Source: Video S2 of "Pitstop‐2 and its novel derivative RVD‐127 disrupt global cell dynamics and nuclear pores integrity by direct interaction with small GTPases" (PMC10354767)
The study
Pitstop-2 was introduced as an inhibitor of clathrin-mediated endocytosis, but effects not explained by clathrin have been reported. The authors look for its other protein targets and test what it does to cultured EA.hy926 human endothelial cells.

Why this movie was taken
It is the Pitstop-2 recording; a companion movie shows an endothelial cell before exposure. A living cell is scanned by high-speed atomic force microscopy (fast tapping mode) in serum-free medium; the paper gives 7.5 µM Pitstop-2 for this experiment. There is no fluorescent label: the brown-to-white colours are the AFM signal, and which AFM channel is shown is not stated. The paper uses these scans to follow lamellipodia and the cortical actin network. Single panel, 14 frames, two images per minute (30 s apart if no frames were dropped). No clock or scale bar is visible; the moment of drug addition relative to the first frame is not stated.

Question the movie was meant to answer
Does exposure to Pitstop-2 affect the cell's edge and its cortical actin network, and if so, how and when?

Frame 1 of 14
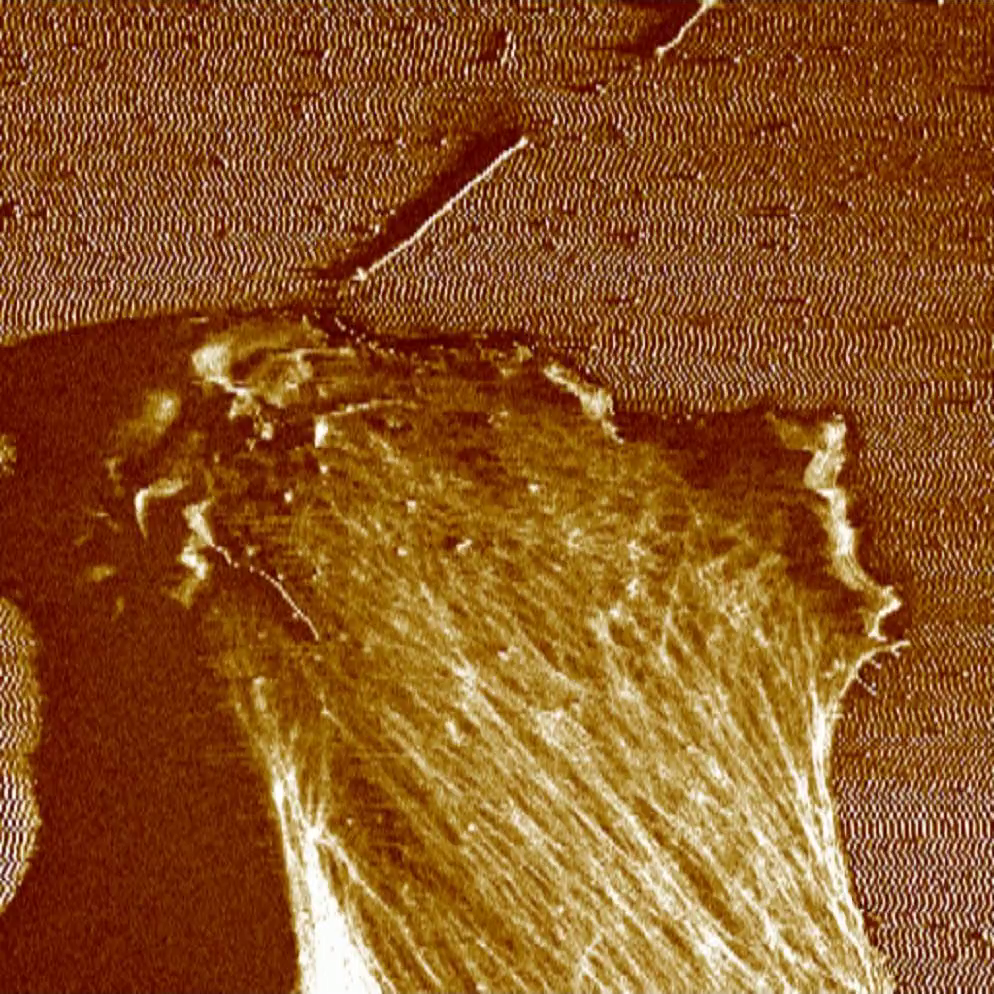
This endothelial cell is well spread and structurally intact, with a bundled actin cortex behind a ruffled margin. The AFM tip presses on the living surface, so stiff filaments under the soft membrane probably supply the contrast. Long, near-parallel bundles run through the cell body and converge into dense cables along both flanks, as expected of contractile actin and myosin II anchored at adhesions. Toward the front they give way to a finer, criss-crossed meshwork.

The bright, folded ridges along the edge fit ruffles, where Rac and Arp2/3 normally drive branched actin against the membrane while retrograde flow pulls the network back. The companion pre-exposure recording shows this same cell, with the same thread and far-flank notch, constantly re-forming broad folded sheets along this margin. The smooth dark expanse beside the near flank is probably not a neighbour or lamella: before exposure its border followed the ruffle crest, as expected where the tip loses contact behind a tall edge. The straight thread was already there, and ruffles reached it, so it is probably an old retraction fibre.

Pitstop-2 was designed to block clathrin's terminal domain; the test is whether it also disturbs this actin balance. The cortical pattern still resembles the last pre-exposure scan, so the recordings probably nearly adjoin. The time of drug addition is still unstated, and overall signal is higher than before, substrate included, so this frame is a starting reference, not a proven untreated state.

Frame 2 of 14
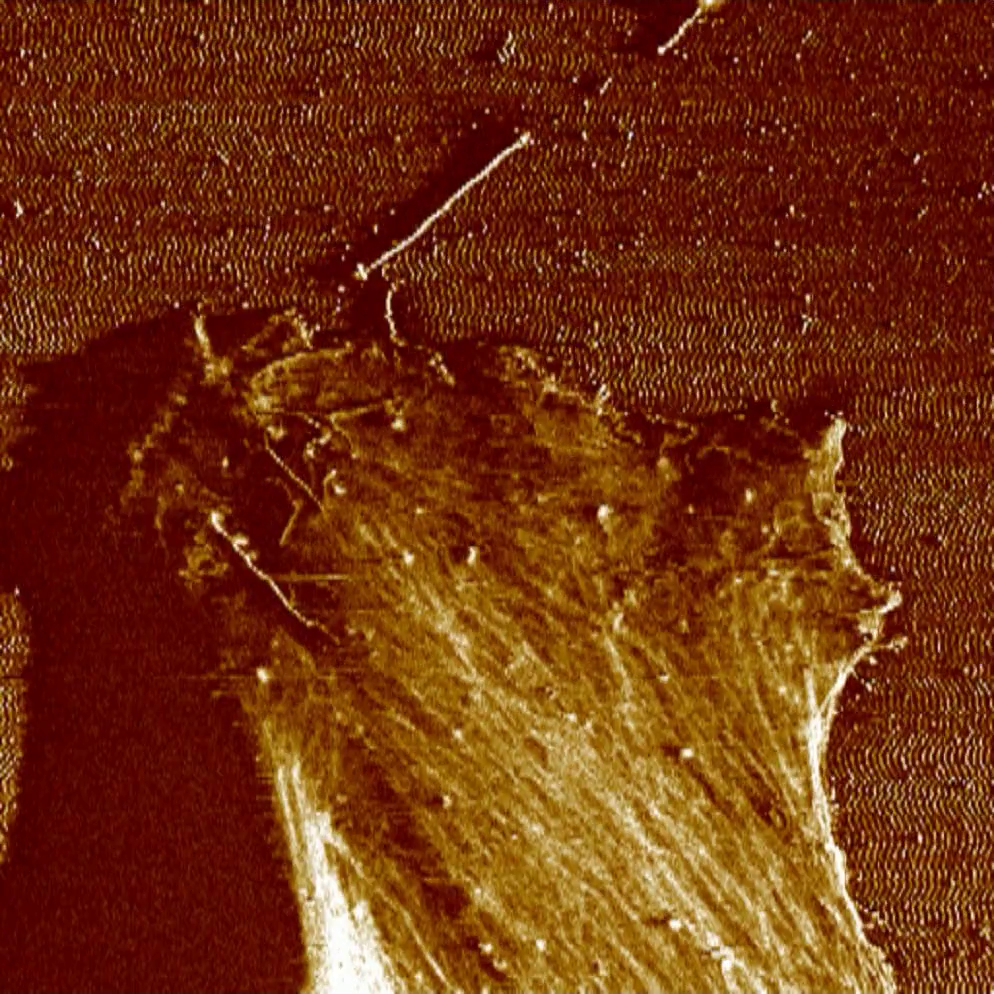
Within one scan interval the cell has lost its broad ruffles while its footprint has barely moved, so its adhesions are probably still holding. The folded sheets on the near side of the front have given way to thin curved ridges and threads, the front ridge has broken into fragments, and the ruffle on the far flank is thinner but in place. The area of broad, bright fold fell about tenfold. Branched actin turns over in tens of seconds, so ruffles can settle this fast if polymerisation stops lifting them. Ordinary ruffle cycling explains it less well: before exposure, individual folds in this same cell came and went, but no scan left the margin this bare.

The cortex itself still slides rearward, by roughly one percent of the field width since the last scan, so actin flow has not stopped. It looks less sharply bundled, but the substrate darkened too and overall signal is returning toward its pre-exposure level, so filament loss is unproven. Rounded dots on the surface were also present before exposure and may be small membrane protrusions, actin foci or debris. Failing protrusion is the earliest change, and Pitstop-2 is a plausible cause.

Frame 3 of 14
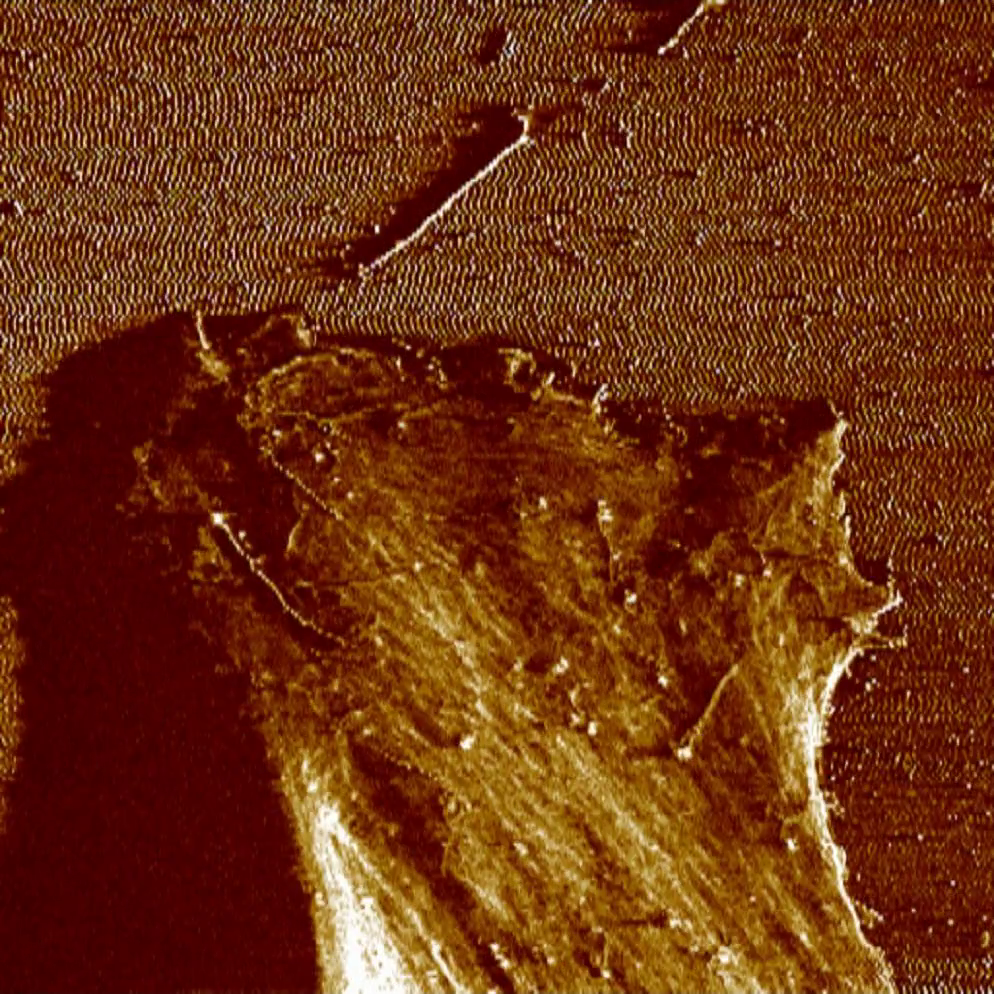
The margin stays without broad ruffles while the cortex keeps flowing rearward, so protrusion has failed before internal movement has. In the middle and front of the cell the bundles look shorter, patchier and less well aligned than in the last few pre-exposure scans. The body's overall signal, however, has only come back to its pre-exposure level, so this is a change of arrangement more than a proven loss of filaments. Severing, reduced polymerisation or a softer cortex would all fit.

The dark wedge between the body and the near flank cable has opened further, but a wider wedge was present throughout the pre-exposure recording, where it was as blank as the untracked area outside the cell. It probably marks a slope the tip cannot follow and should not be read as a hole in the cortex.

The flank cables persist. The near one has shifted inward toward its base and the far one has begun to bow in slightly, so thick, anchored bundles probably still carry tension. The front margin remains broken into short ridges, consistent with weak Arp2/3-driven protrusion. A new thread ending in a dot on the cell surface could be a membrane fold or an exposed filament bundle. Pitstop-2 is a plausible cause, but its timing remains unknown.

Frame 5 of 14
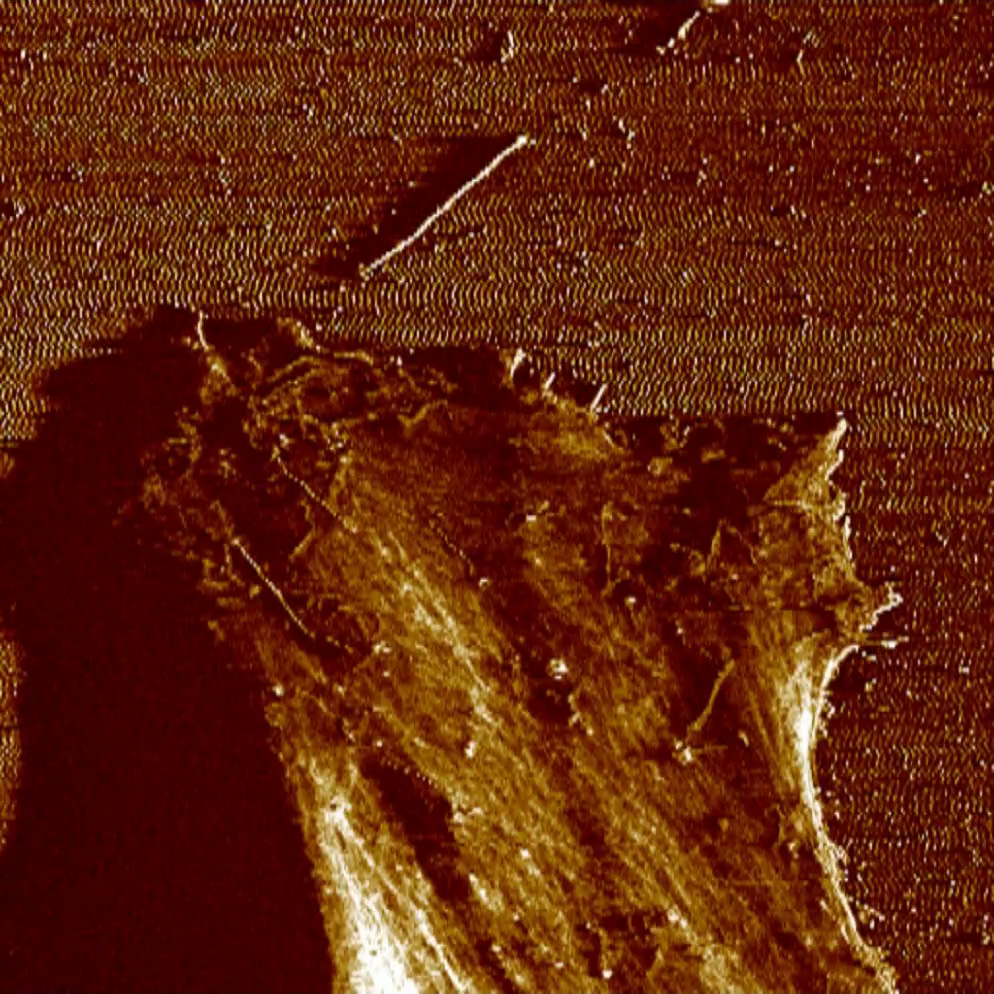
The endothelial cortex is now changing beyond its earlier range: signal over the body has fallen below every pre-exposure scan of this cell, while the bare substrate has not, so filament loss or softening is likelier than dimming alone. The loss is most evident between the thicker bundles. Stress-fibre actin typically exchanges over minutes (PMC9639824), more slowly than branched actin, so weakened Arp2/3 assembly could produce this pattern. Myosin drawing filaments into fewer bundles, or a softer cortex, would also fit. The sharply bounded dark wedge beside the near cable is weaker evidence, because poor tip tracking on a slope was already blank there before exposure.

Rearward sliding of the cortex slows markedly in the latest scan, to a fraction of its earlier pace. In other cells, retrograde flow depends on actin turnover (PMC5299216), so this fits failing assembly, although less myosin pull would also slow it.

At the front, ridges have resolved into short straight spikes, and the near side of the margin has become a tangle of threads. The spikes are probably filopodia or retraction fibres left as the thin margin withdraws slightly. Both flank cables keep shifting inward; the far one has bowed in by nearly two percent of the field width since the first frame, suggesting persistent tension. Pitstop-2 remains a plausible cause.

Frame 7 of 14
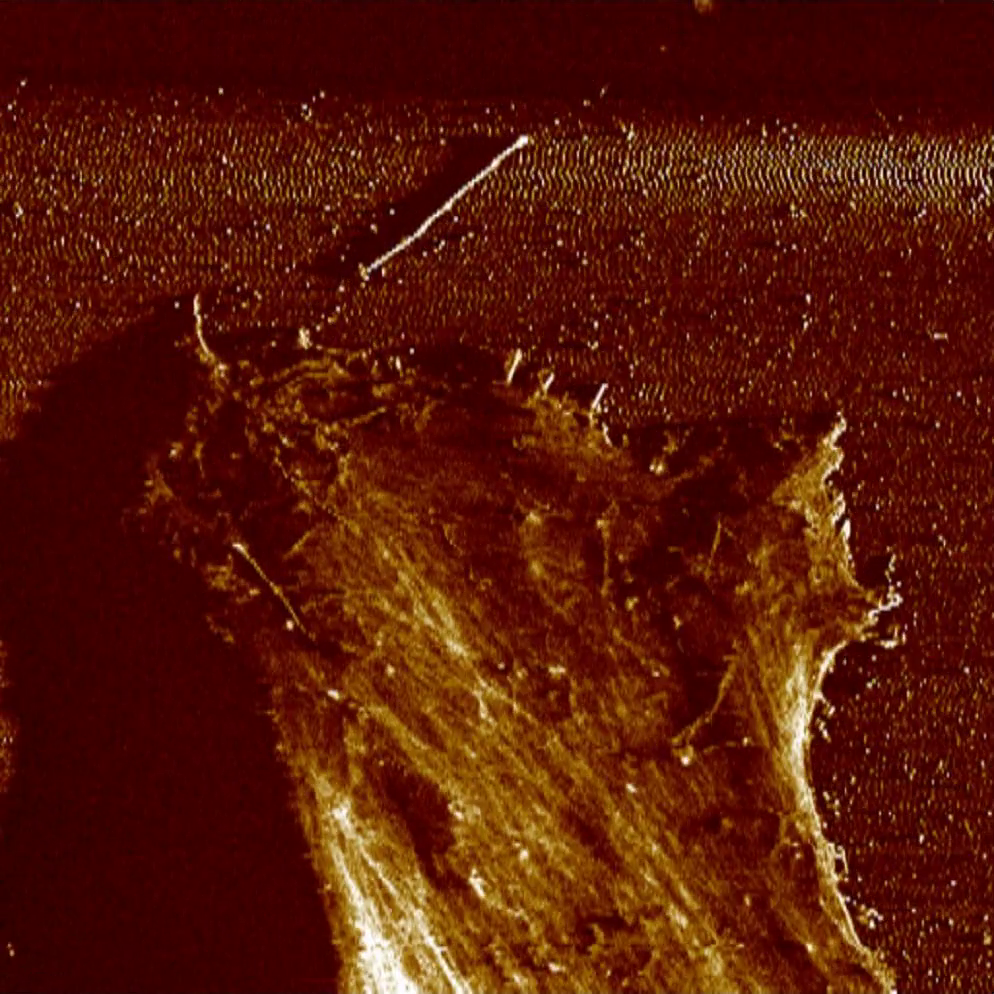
The cell's cortex has stopped flowing. Its bundle pattern now stays in place from scan to scan, whereas before exposure and in the first scans it slid rearward, so assembly at the front and myosin-driven transport of the network have probably stalled together. The thin front stays inactive and frayed, with no broad new ruffle. The short spikes keep their positions, suggesting anchored retraction fibres more than exploring filopodia.

On the near side of the front, the continuous edge ridge has broken up, and a curved thread now stands clear of the margin, as expected if membrane withdraws around an attached strand. A faint dotted trail links this margin to the older straight thread beyond it.

The body bundles remain distinct. The dark wedge beside the near cable has become shorter, with blurred ends; because it probably reflects poor tip contact on a slope, this need not mean regrowth. The tip also missed the substrate at the start of this scan, giving the same blank tone as the smooth area beside the cell, which supports reading that area as untracked and not as a lamella.

Both flanks still creep inward, so edge tension persists although the cortex no longer flows. A stalled but still tensed network fits a drug that blocks actin turnover, but nothing here isolates the mechanism.

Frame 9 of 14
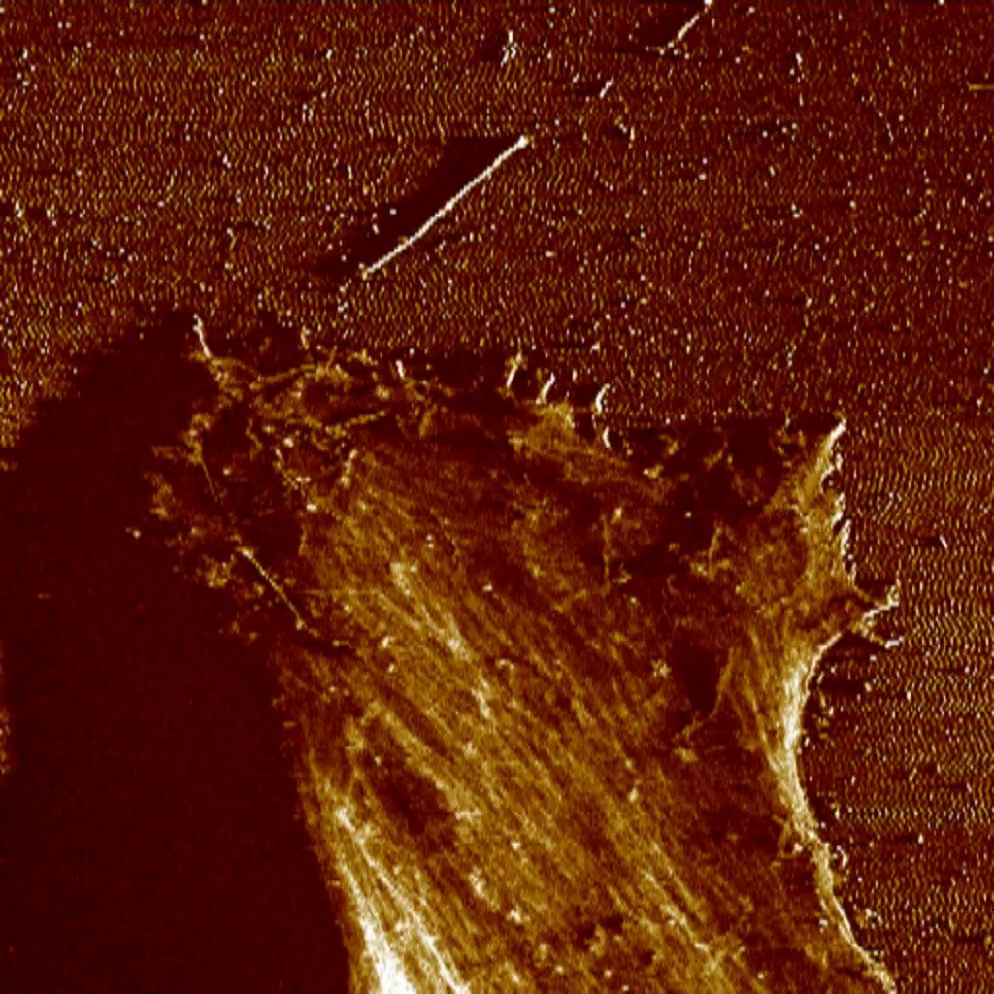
The cell continues drawing in along both flanks between attachments that hold, so edge contraction outlasts protrusion. The far-flank cable has moved inward step by step since the first scans, by about three percent of the field width in all, and deepened its concave edge, while the pointed corner stays put and two short strands still tether it. An actomyosin cable pulling between anchored points would do this; weaker adhesion along the arc, or less protrusion opposing steady myosin pull, would also fit. The near cable also continues inward at its base.

The cortex between them remains almost stationary. Long parallel bundles remain well resolved across the body and look slightly better aligned than two scans ago, so the cortex is thinned, not dismantled. The front spikes keep their bases and no broad ruffle returns. The curved thread on the near side of the front is shorter, as if retracting or detaching.

The same cell ruffled continuously through about seven minutes of pre-exposure scans, so this lasting silence is unlikely to be a normal pause. Loss of lamellipodial activity with retained contractility is consistent with a Pitstop-2 effect.

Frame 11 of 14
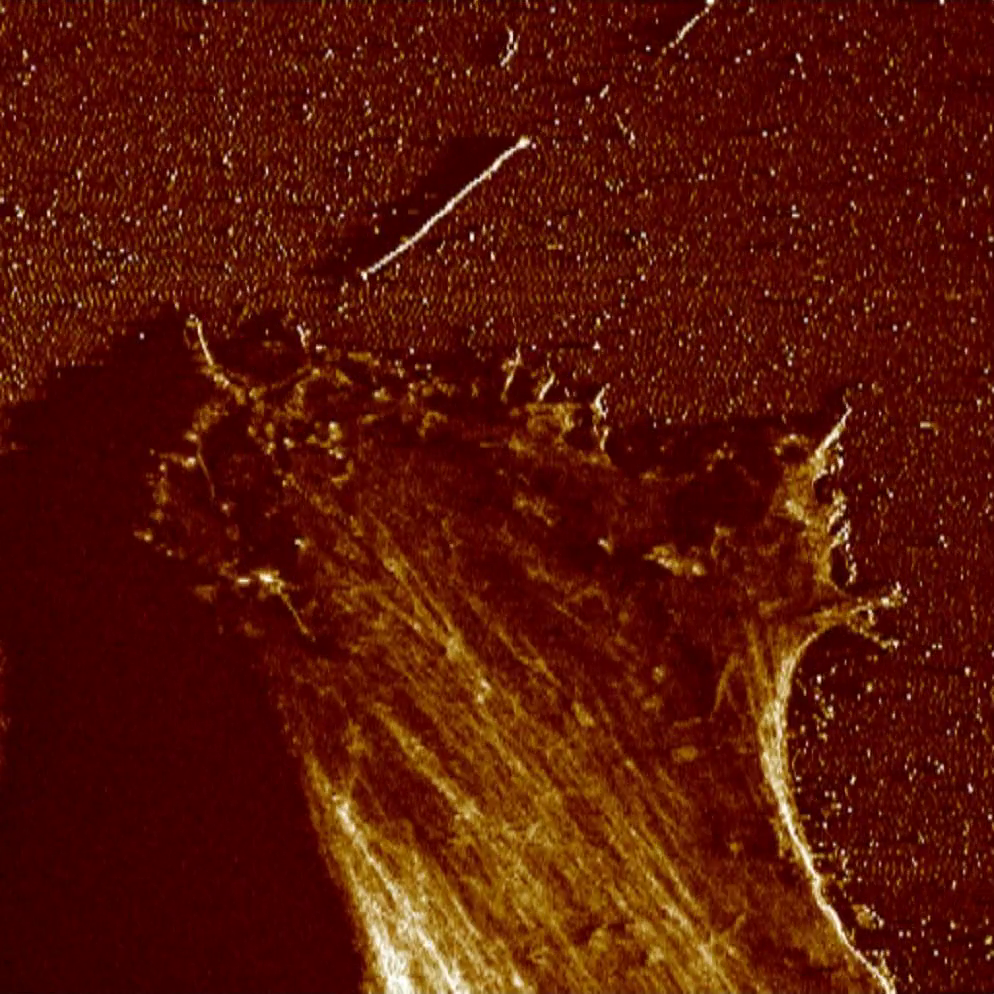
The cell has gone on contracting along its edge. After the bundles briefly stood out more brightly one scan ago, loss of the fine cortical meshwork has resumed in the latest scan. Long bundles now stand apart across the body, while the cortex between them and behind the front has darkened. Dimmer overall signal contributes, but the bundles stay sharp, so selective filament loss or bundling by myosin remains likelier than dimming alone. The bundles still do not slide rearward.

The far-flank cable has moved steadily inward into a smoother, deeper arc, now more than four percent of the field width from its starting line, while its corner strands stay fixed and stretch into clearer tethers. Dots on the vacated substrate may be adhesion or membrane remnants. The near cable also shifts inward at its base.

Behind the front, threads have given way to compact clumps, and the near side of the margin looks more beaded. These could be collapsed actin or folded, slack membrane. Most spikes persist, without renewed ruffling. Against the same cell's steady ruffling before exposure, this strengthens the case for failing branched actin with surviving contractility, though it does not by itself show how Pitstop-2 would act.

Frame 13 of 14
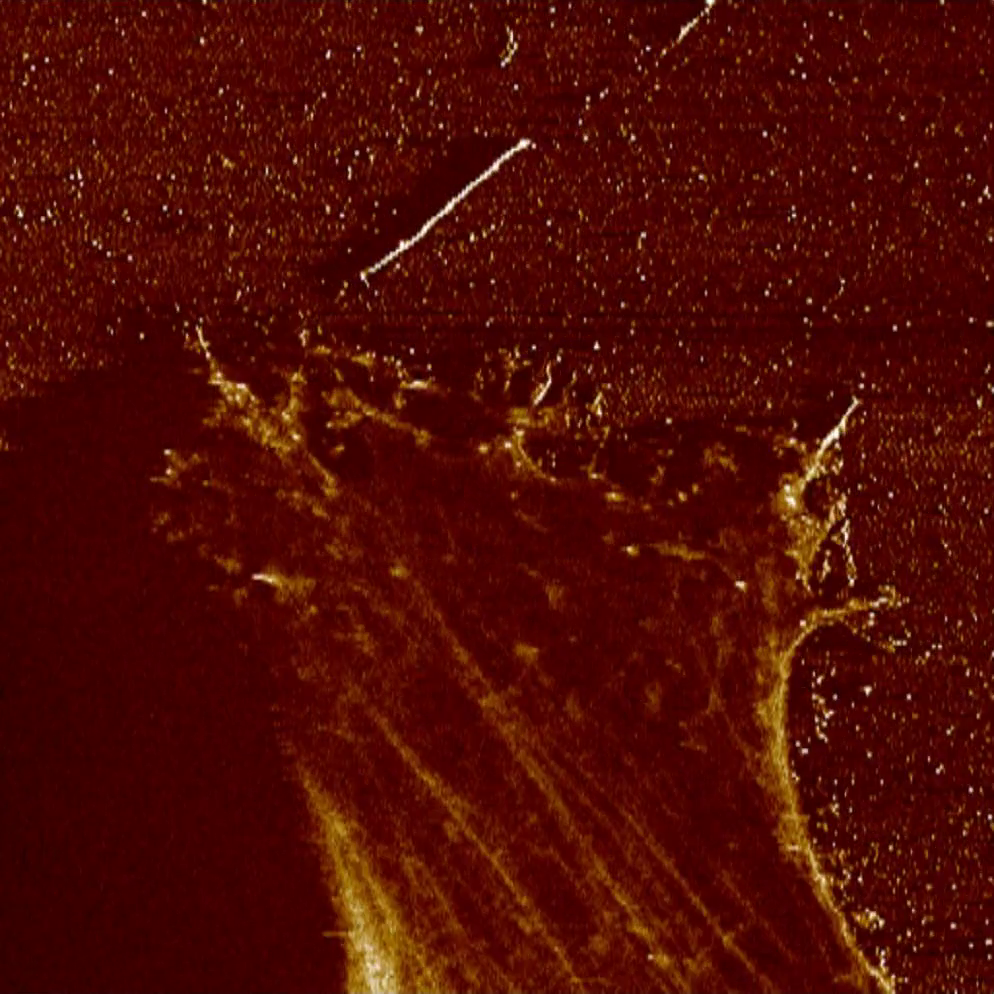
The cell has entered its fastest phase of cortical loss: within about a minute the dense array of bundles has thinned to a few long, widely spaced strands in an almost featureless cortex. Bundle contrast is now far below anything in this cell's pre-exposure scans. Weaker signal, also seen on the substrate, exaggerates this, but the body has dimmed much more than the substrate, and surviving strands remain traceable while their neighbours disappear. Net filament disassembly is probable; merging of bundles, or a cortex too soft or too far below the membrane for the tip to sense, could contribute.

The flank cables are now affected too. In the first of these two scans both relaxed outward together, the far arc by about one percent of the field width, and both became fainter; in the second they moved little. This reversal of the earlier steady inward creep, coinciding with bundle loss, suggests that both edges are losing actomyosin tension.

At the front, several spikes have faded and clumps have drawn into strands. The far front corner has withdrawn around a knot, leaving threads probably still anchored. The sequence, margin first and thick bundles later, fits a progressive Pitstop-2 effect, but the unknown addition time prevents measuring its exact delay.

